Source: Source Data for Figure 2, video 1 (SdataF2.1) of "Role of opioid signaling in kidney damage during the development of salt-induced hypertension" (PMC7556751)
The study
The authors use isolated rat and human glomeruli, cultured human podocytes and Dahl salt-sensitive rats to ask whether opioid receptors affect calcium in podocytes, the cells of the kidney's filtration barrier.

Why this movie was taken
It goes with the test of a kappa opioid receptor agonist, BRL 52537 (100 µM), on cultured immortalized human podocytes, with or without calcium in the bath. Cells are loaded with Fluo-4 AM (green, brighter when intracellular calcium rises) and filmed by confocal microscopy in one field. The file is one of the videos for the 2 mM or 0 mM calcium bath; from the file order it is probably 2 mM, but this is not labelled. There are 62 frames, with no printed clock or scale bar. The methods give 4 s per frame for calcium imaging, but the figure uses stills up to 6 min, so the interval here is uncertain. The moment the agonist is added is not stated.

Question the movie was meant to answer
Does Fluo-4 signal in the podocytes change over the recording when the agonist is applied, and if so when, in which cells and for how long?

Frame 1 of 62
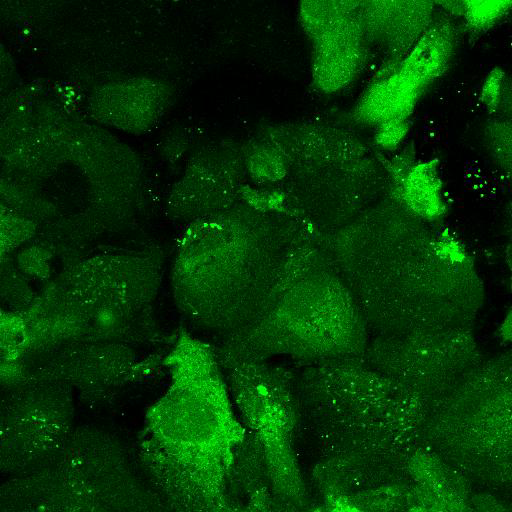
These cultured human podocytes come from the cell type that wraps glomerular capillaries with interlocking foot processes and helps keep protein out of the urine. In the kidney, podocytes hold cytosolic calcium low with pumps and exchangers, while entry channels such as TRPC6 and release from the endoplasmic reticulum can raise it. Sustained excess remodels the actin that shapes the foot processes and can make the filter leak. The experiment asks whether activating the kappa opioid receptor, a Gi/o-coupled receptor, with BRL 52537 raises calcium. Comparing baths with and without calcium helps separate entry from store release.

The cells are probably at or near rest, although one frame cannot establish a baseline and the time of agonist addition is unknown. Most of the broad, flat, closely packed podocytes give weak, diffuse Fluo-4 signal, while a few compact or tapering cells are much brighter. Those could have higher calcium, but Fluo-4 brightness also depends on dye loading and cell thickness, so the difference cannot be read as calcium alone. In one bright tapering cell, a dimmer oval, probably the nucleus, sits within brighter cytoplasm. Puncta in several cells are probably dye trapped in vesicles such as lysosomes. A response should therefore be judged by each cell's change from its own starting signal.

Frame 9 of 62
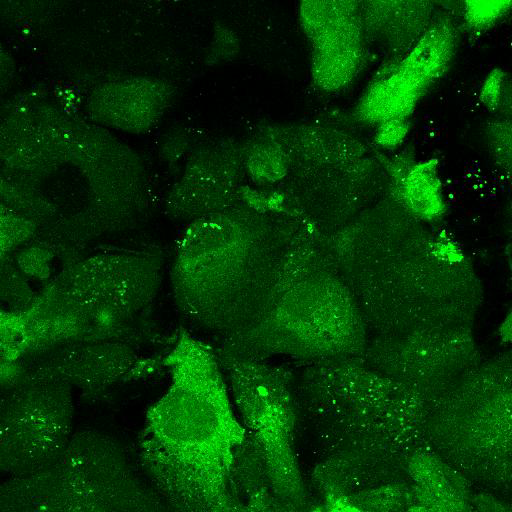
Most podocytes are still holding cytosolic calcium near its starting level. Fluo-4 stays within flicker in the broad flat cells, so no field-wide rise has begun, and this early stretch works as a provisional baseline, though whether BRL 52537 is already in the bath is unknown. A few already bright cells creep upward from about frame 7: the lower part of the tapering podocyte and an elongated cell beside a puncta-rich neighbour gain roughly a tenth by frame 9. That could be a slow calcium rise, but the tapering cell's nucleus also stands out more from its cytoplasm, so a small focus shift probably contributes.

The abrupt exception is a small, roughly triangular patch in the nearly dark area beside the upper group of bright cells. It is absent through frame 7, appears at its brightest at frame 8 and is already dimmer at frame 9. It could be a brief calcium rise in a thin or weakly loaded podocyte, from store release or entry, with pumps and exchangers starting to clear it. A cell fragment drifting through the focal plane would look similar, and one isolated patch does not establish a drug response.

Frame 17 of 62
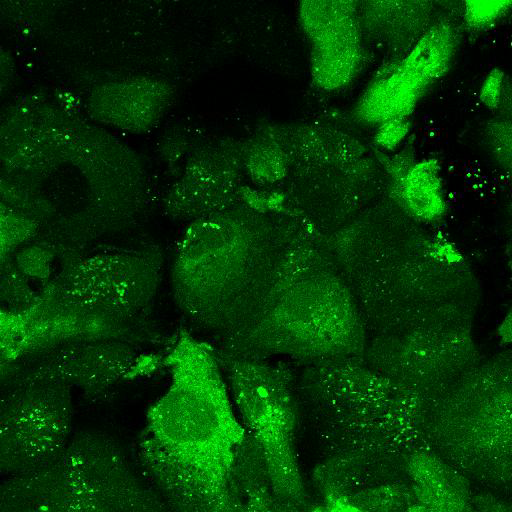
Most podocytes are still not mounting an abrupt calcium response: diffuse Fluo-4 stays near its starting level in most broad cells and falls by about a sixth in one of the broadest. The triangular patch beside the upper bright cells fades out by about frame 12, so whatever caused it was brief; this fits a calcium transient cleared by pumps, but also a fragment leaving focus.

The culture jolts very slightly at frame 13 and settles by frame 17, as it might when solution is added. In a companion film of this experiment, a larger jolt around frames 15 to 16 comes just before nearly every cell lights up. Here no such rise follows by frame 17, so if the jolt marks BRL 52537 reaching the bath, these cells have not yet answered together.

The vesicle-like puncta become more distinct in several separate cells, mostly from frame 14 on, without a matching rise in the cytosol around them, and a blurred round spot in a neighbouring cell fades. A focal shift into a vesicle-rich layer explains both. It explains less well the thin process beside the tip of the tapering podocyte, whose Fluo-4 signal nearly doubles between frames 9 and 17, starting before the jolt. The tapering and elongated cells also stay somewhat above their start.

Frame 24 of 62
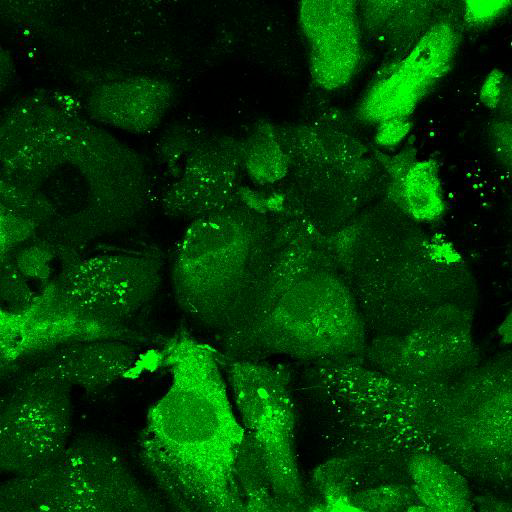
Most broad podocytes are still holding cytosolic calcium near its starting level, but one small compartment has broken from that pattern. The thin process beside the tip of the tapering podocyte keeps climbing slowly through frame 20, then its Fluo-4 signal surges from frame 21 and is near saturation by frame 23, while its outline changes little. The adjoining flat cell body does not surge with it, so focus drift, suggested earlier for this process, now looks a weaker explanation.

A local calcium rise is more likely. In a thin process, little cytosol dilutes incoming calcium, so entry through channels or a leaky membrane could outrun the pumps. The process may belong to another cell or be a detached fragment, which would explain why the signal does not spread. If BRL 52537 is present, this could be an early local response, but one site cannot separate that from spontaneous activity or injury.

Several already bright cells also rise, far more gently. The tapering podocyte's cytoplasm is now about a fifth above its start and the elongated cell beside the puncta-rich one about half above. A slow, sustained calcium rise would do this, but puncta and nuclear outlines sharpen over the same frames, so refocusing into thicker cytoplasm could account for much of it.

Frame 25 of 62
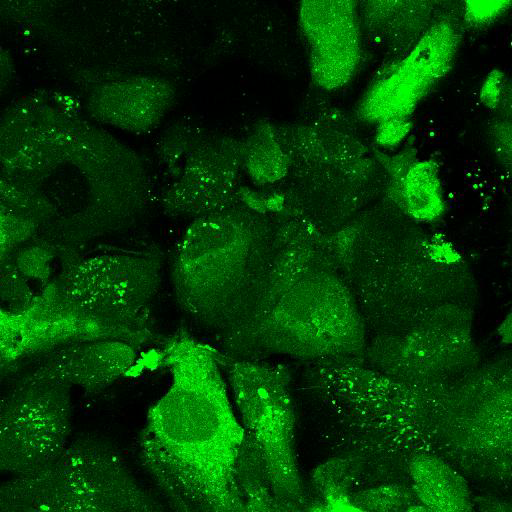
A neighbouring flat podocyte now seems to be joining in: its cytosolic calcium probably begins to rise at the end that touches the bright process. In one frame interval, diffuse Fluo-4 signal there goes from barely above background to clearly visible, strongest in a smooth oval that is probably the nucleus, and fades toward the far side of the cell. In the same interval a thin sheet on the other side of that end, reaching toward the puncta-rich cell, lights faintly around a small ring-like hole. It may be a lamella of the same flat cell, in which case its small volume would let calcium show early, or part of another cell. The puncta stay in place and most other cells hold their level, so a global focus shift explains this poorly. Calcium passes readily through nuclear pores, and Fluo-4 often reads brighter in the nucleus, so a cytosolic rise could show there first.

This weakens the earlier view that the signal stays confined: the process, still very bright, may belong to this flat cell or have signalled to it, whereas the tapering podocyte has not changed. A single frame cannot show whether the rise will last, or whether BRL 52537 caused it.

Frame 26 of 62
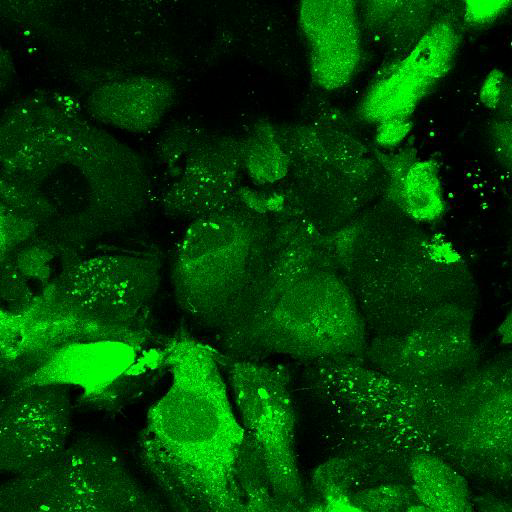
The flat podocyte beside the bright process is now undergoing a large, cell-wide calcium rise, confirming that the faint increase at frame 25 was its onset. Within one frame interval Fluo-4 saturates through the presumed nucleus and surrounding cytoplasm, hiding the puncta and any nuclear boundary, so the true peak cannot be read. A thin, finely spiked margin also becomes visible in the dark gap beside it, probably a lamella that was too dim to see before. The faint sheet on the opposite side stays lit without climbing further.

So steep a climb suggests self-amplifying store release through IP3 receptors, strong entry through channels, or both; sudden membrane damage is also possible, and would probably be followed by dye loss. The adjoining process dims slightly as the body fills, fitting an earlier signal there, though not proving they are connected. The tapering podocyte and other cell bodies hold their level, so the strong rise stays in one cell, and a link to BRL 52537 remains unproven.

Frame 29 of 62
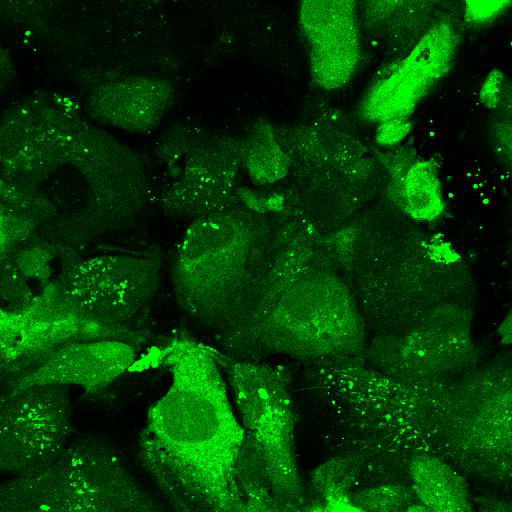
The flat podocyte is now clearing its calcium rise, making this a brief transient rather than a sustained overload. Fluo-4 saturation shrinks toward the presumed nucleus at frame 27, the cytoplasm falls first by frame 28, and by frame 29 the whole cell is much dimmer, though still about twice its pre-rise level, with its puncta visible again. The spiked lamella and the faint sheet on the opposite side fade too, so both may belong to this cell. Plasma-membrane pumps, exchangers and ER reuptake are probably removing the calcium; the nucleus lags because its calcium must mostly drain out through the pores. This ordered decline makes a membrane rupture less likely, although some dye loss remains possible.

The adjoining process eases only slightly and stays very bright while the body recovers, so the earlier idea that it belongs to this cell now looks weaker: free continuity should let the two equilibrate. A separate, perhaps damaged, fragment fits better. Neighbouring podocytes do not follow, so there is still no field-wide response attributable to BRL 52537.

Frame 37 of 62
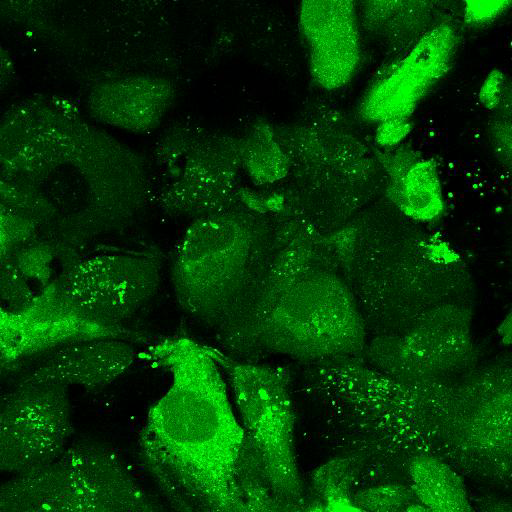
The flat podocyte has finished its calcium transient: Fluo-4 drops sharply again at frame 30 and is near its dim pre-rise level by frames 32 to 34, with only its puncta standing out. It stays there through frame 37, so pumps and ER reuptake have probably restored rest, with no second rise so far.

The adjoining process instead breaks down. Still bright but fading at frame 30, it becomes lumpy and thinner by frame 32, then splits into rounded beads while its end beside the flat cell shortens. By frame 37 only a few bright beads remain near the tapering podocyte's tip. This supports the damaged-process idea. Its long calcium rise could have activated calpain, a calcium-dependent protease linked to cytoskeletal injury in cultured human podocytes (PMC9136128), letting the membrane round up, but nothing here reports protease activity and injury could have caused both. Some beads may have detached, and dye loss may also contribute.

The tapering podocyte's body and other neighbours hold their level over this stretch, so no field-wide response to BRL 52537 appears.

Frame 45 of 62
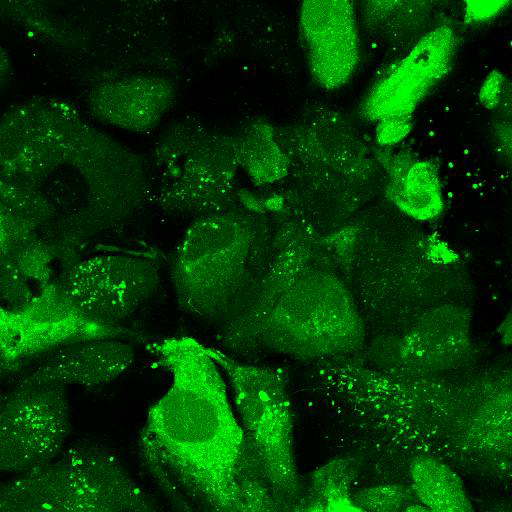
A second thin podocyte process now goes through its own brief calcium rise, while the flat podocyte stays at rest after its earlier transient. This narrow strip, curving along the edge of the puncta-rich cell, is faint through frame 39 apart from a small flicker at frame 38. At frame 40 Fluo-4 jumps at the end facing the neighbouring rounded cell; by frame 41 the far end has caught up as the first end begins to fall. The rise thus travels along the strip within about one frame interval, as a calcium wave carried by diffusion and store release would. By frame 45 it has faded to slightly above its start. This direction makes a movement into the focal plane less likely. The cell body beneath does not brighten, so the strip may belong to another cell, or its calcium may be cleared before it spreads. Unlike the first process, it recovers without breaking into beads, which suggests pumps kept up.

The beads near the tapering podocyte's tip become smaller and dimmer, fitting dye loss, detachment or drift out of focus. The tip itself brightens by about a third, mostly at frames 40 to 41, while the cell's body barely changes; thickening as its edge draws in could do this as well as local calcium. Events therefore remain scattered and mostly local rather than a shared response to BRL 52537, though a patchy drug effect remains possible.

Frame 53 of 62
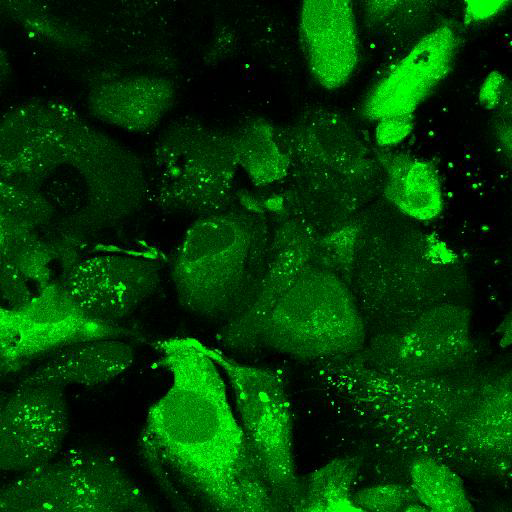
Two small podocyte compartments fire calcium transients again, so these look like repeating local signals rather than single accidents. The strip along the puncta-rich cell lets its Fluo-4 signal fall through about frame 50, then brightens abruptly at frame 52 at the end toward the neighbouring rounded cell, while its far end has not yet risen. By frame 53 the far end peaks as the first end starts to ease. The wave therefore starts at the same end as the previous one, 12 frames later (about 48 s if frames are 4 s apart), which suggests a fixed trigger site there, such as a store-release site, an entry channel cluster or a contact with the rounded cell.

The triangular patch near the upper bright cells, last seen around frames 8 to 11, returns faintly at frame 49, is clearest at frame 50 and is almost gone by frame 53. Its return in the same place and shape makes the earlier drifting-fragment explanation unlikely; a thin, weakly loaded podocyte that fires, clears its calcium and refills its stores, or briefly reopens entry channels, fits better. Nearby cells hold their level, so refocusing explains neither event well.

The beads by the tapering podocyte's tip have mostly faded, and the flat podocyte stays at rest. The two events are not synchronous, and a shared response to BRL 52537 is still not evident.

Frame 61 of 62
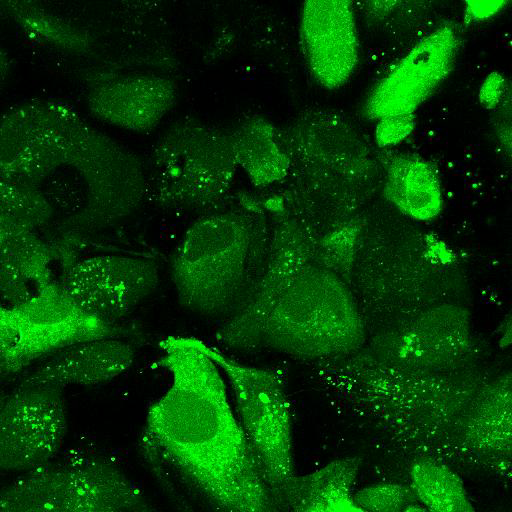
The thin strip along the puncta-rich podocyte is completing its second calcium transient. Its Fluo-4 signal falls steadily from frame 54, is faint by frame 56 and is near its starting level from about frame 57 on. The cell body beneath again stays dim, so pumps and ER reuptake probably clear this compartment before calcium spreads, or the strip belongs to another cell. A second recovery without beading argues against lasting membrane damage there.

The tapering podocyte changes shape at its tip: a finely fringed edge at frame 53 becomes shorter and more rounded by frames 57 to 61, perhaps as small protrusions retract or bleb. The tip brightens by about a tenth between frames 55 and 57 while the cell's main cytoplasm stays level, so membrane and cytoplasm gathering into a thicker edge is at least as likely as calcium.

The flat podocyte stays at rest and the triangular patch stays dark. The elongated cell beside the puncta-rich one, and a few cell margins elsewhere, continue to brighten slowly, which a slow calcium rise or continuing focus drift could explain. With one frame left, no abrupt shared rise has appeared, and without the time of addition none of the events can be assigned to BRL 52537.

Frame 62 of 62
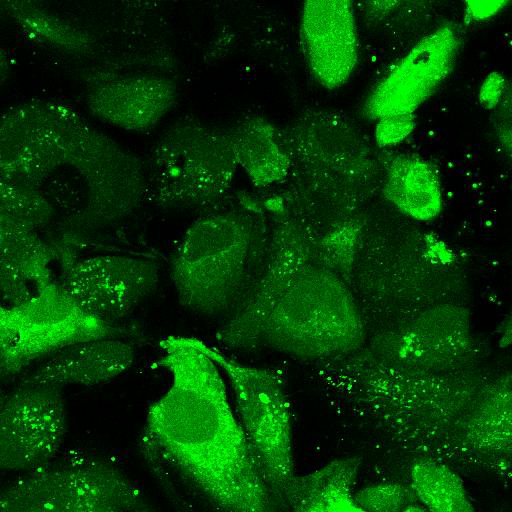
The podocytes end the recording with cytosolic calcium close to where it stood one frame earlier. No cell starts a new transient, and the flat podocyte, the thin strip and the triangular patch all remain quiet. Pumps, exchangers and ER reuptake have therefore probably kept up in the compartments that recovered; the beaded process is the exception.

The movie shows local, abrupt Fluo-4 rises at different times, plus a slow climb in some already bright cells that focus drift confounds. The only large whole-cell transient, in the flat podocyte, runs from about frame 25 to 32, roughly half a minute if frames are 4 s apart. A companion film from the same figure behaves very differently: almost every cell saturates together from frames 17 to 18, and about three quarters of the field more than doubles. BRL 52537 has been reported to drive calcium influx into cultured human podocytes, with TRPC6 implicated (PMC12448382). The missing shared rise here would therefore fit a calcium-free bath better than 2 mM calcium, though neither film is labelled and no agonist response, or no agonist, would look alike.

In a calcium-free bath the local transients would have to come mainly from stores, which Gi/o receptors can help release through βγ subunits and phospholipase C. Spontaneous activity or injury would fit too. Without the addition time, a control or a confirmed bath, the events cannot be assigned to BRL 52537 or used to separate entry from store release.

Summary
Podocytes keep cytosolic calcium low with pumps and exchangers, while channel entry and store release can raise it briefly. Here, most cells showed no abrupt response, and the sharp calcium events were local and asynchronous. A triangular patch lit at frame 8 and again at frame 50. A thin process near the tapering podocyte brightened slowly from about frame 10, surged from 21 and neared saturation by 23. At frame 25 the adjoining flat podocyte and a thin sheet beside it began to light; the flat cell saturated at frame 26 and was near its starting level by frame 32, about 28 s at 4 s per frame. The process then broke into beads by frame 37, probably from damage. A strip along the puncta-rich cell carried two calcium waves, at frames 40 to 41 and 52 to 53, both starting at the end facing the rounded cell. Some already bright cells also climbed slowly from about frame 7: the tapering podocyte's cytoplasm gained about a quarter to two thirds, depending on region, and the elongated cell beside the puncta-rich one doubled. Nuclei and puncta sharpened in step, so focus drift probably explains part of this.

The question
Partly. Abrupt Fluo-4 changes occur in a few compartments at different times: the triangular patch (frames 8 to 11 and 49 to 53), the thin process (surging at 21, fading from about 25 and beading from 32), the flat podocyte (25 to 32) and the strip (40 to 45 and 52 to 56). Only the flat podocyte shows a clear whole-cell transient. The slow brightening of some bright cells lasts to the end but is ambiguous, because it began before any sign of addition and tracks focus. A slight jolt of the culture at frame 13 may mark the addition, but no abrupt shared rise follows. In a companion film from the same figure, a jolt around frames 15 to 16 is followed at once by saturation of nearly every cell, then slow recovery with cell shrinkage. BRL 52537 is reported to drive calcium influx in human podocytes, with TRPC6 implicated (PMC12448382), so this movie is more likely the calcium-free bath than the file order suggests. That remains a guess: neither film is labelled, the agonist may not have been given or may have failed, and no vehicle control is available. The frame interval is also uncertain.

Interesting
1. The process surged before its flat neighbour fired (frames 21 to 26), then beaded. A damaged process may release ATP that activates purinergic receptors next door. Confidence is low, as this happened once. Apyrase or P2 receptor blockers should prevent the neighbour's rise after laser injury to one process, with a membrane-impermeant dye reporting damage.

2. The strip fired twice, 12 frames apart, each time as a wave from the same end, and the triangular patch fired twice in the same outline, while nearby cell bodies stayed quiet. Thin podocyte regions may have fixed trigger sites and handle calcium independently. Confidence in the recurrence and direction is moderate to high, in the mechanism low. Faster imaging of a membrane-targeted ratiometric sensor, with thapsigargin or TRPC6 block and a vehicle control, could test this.

3. The small bright cell by the dark gap has a spiky margin through about frame 17 but a smooth one by frame 37, and the tapering cell's tip brightens at frames 40 to 41 and later rounds. This may be actin-based protrusions retracting. Confidence is low to moderate, since focus drifts. Z-stacks with an actin reporter, with and without agonist, would distinguish these.

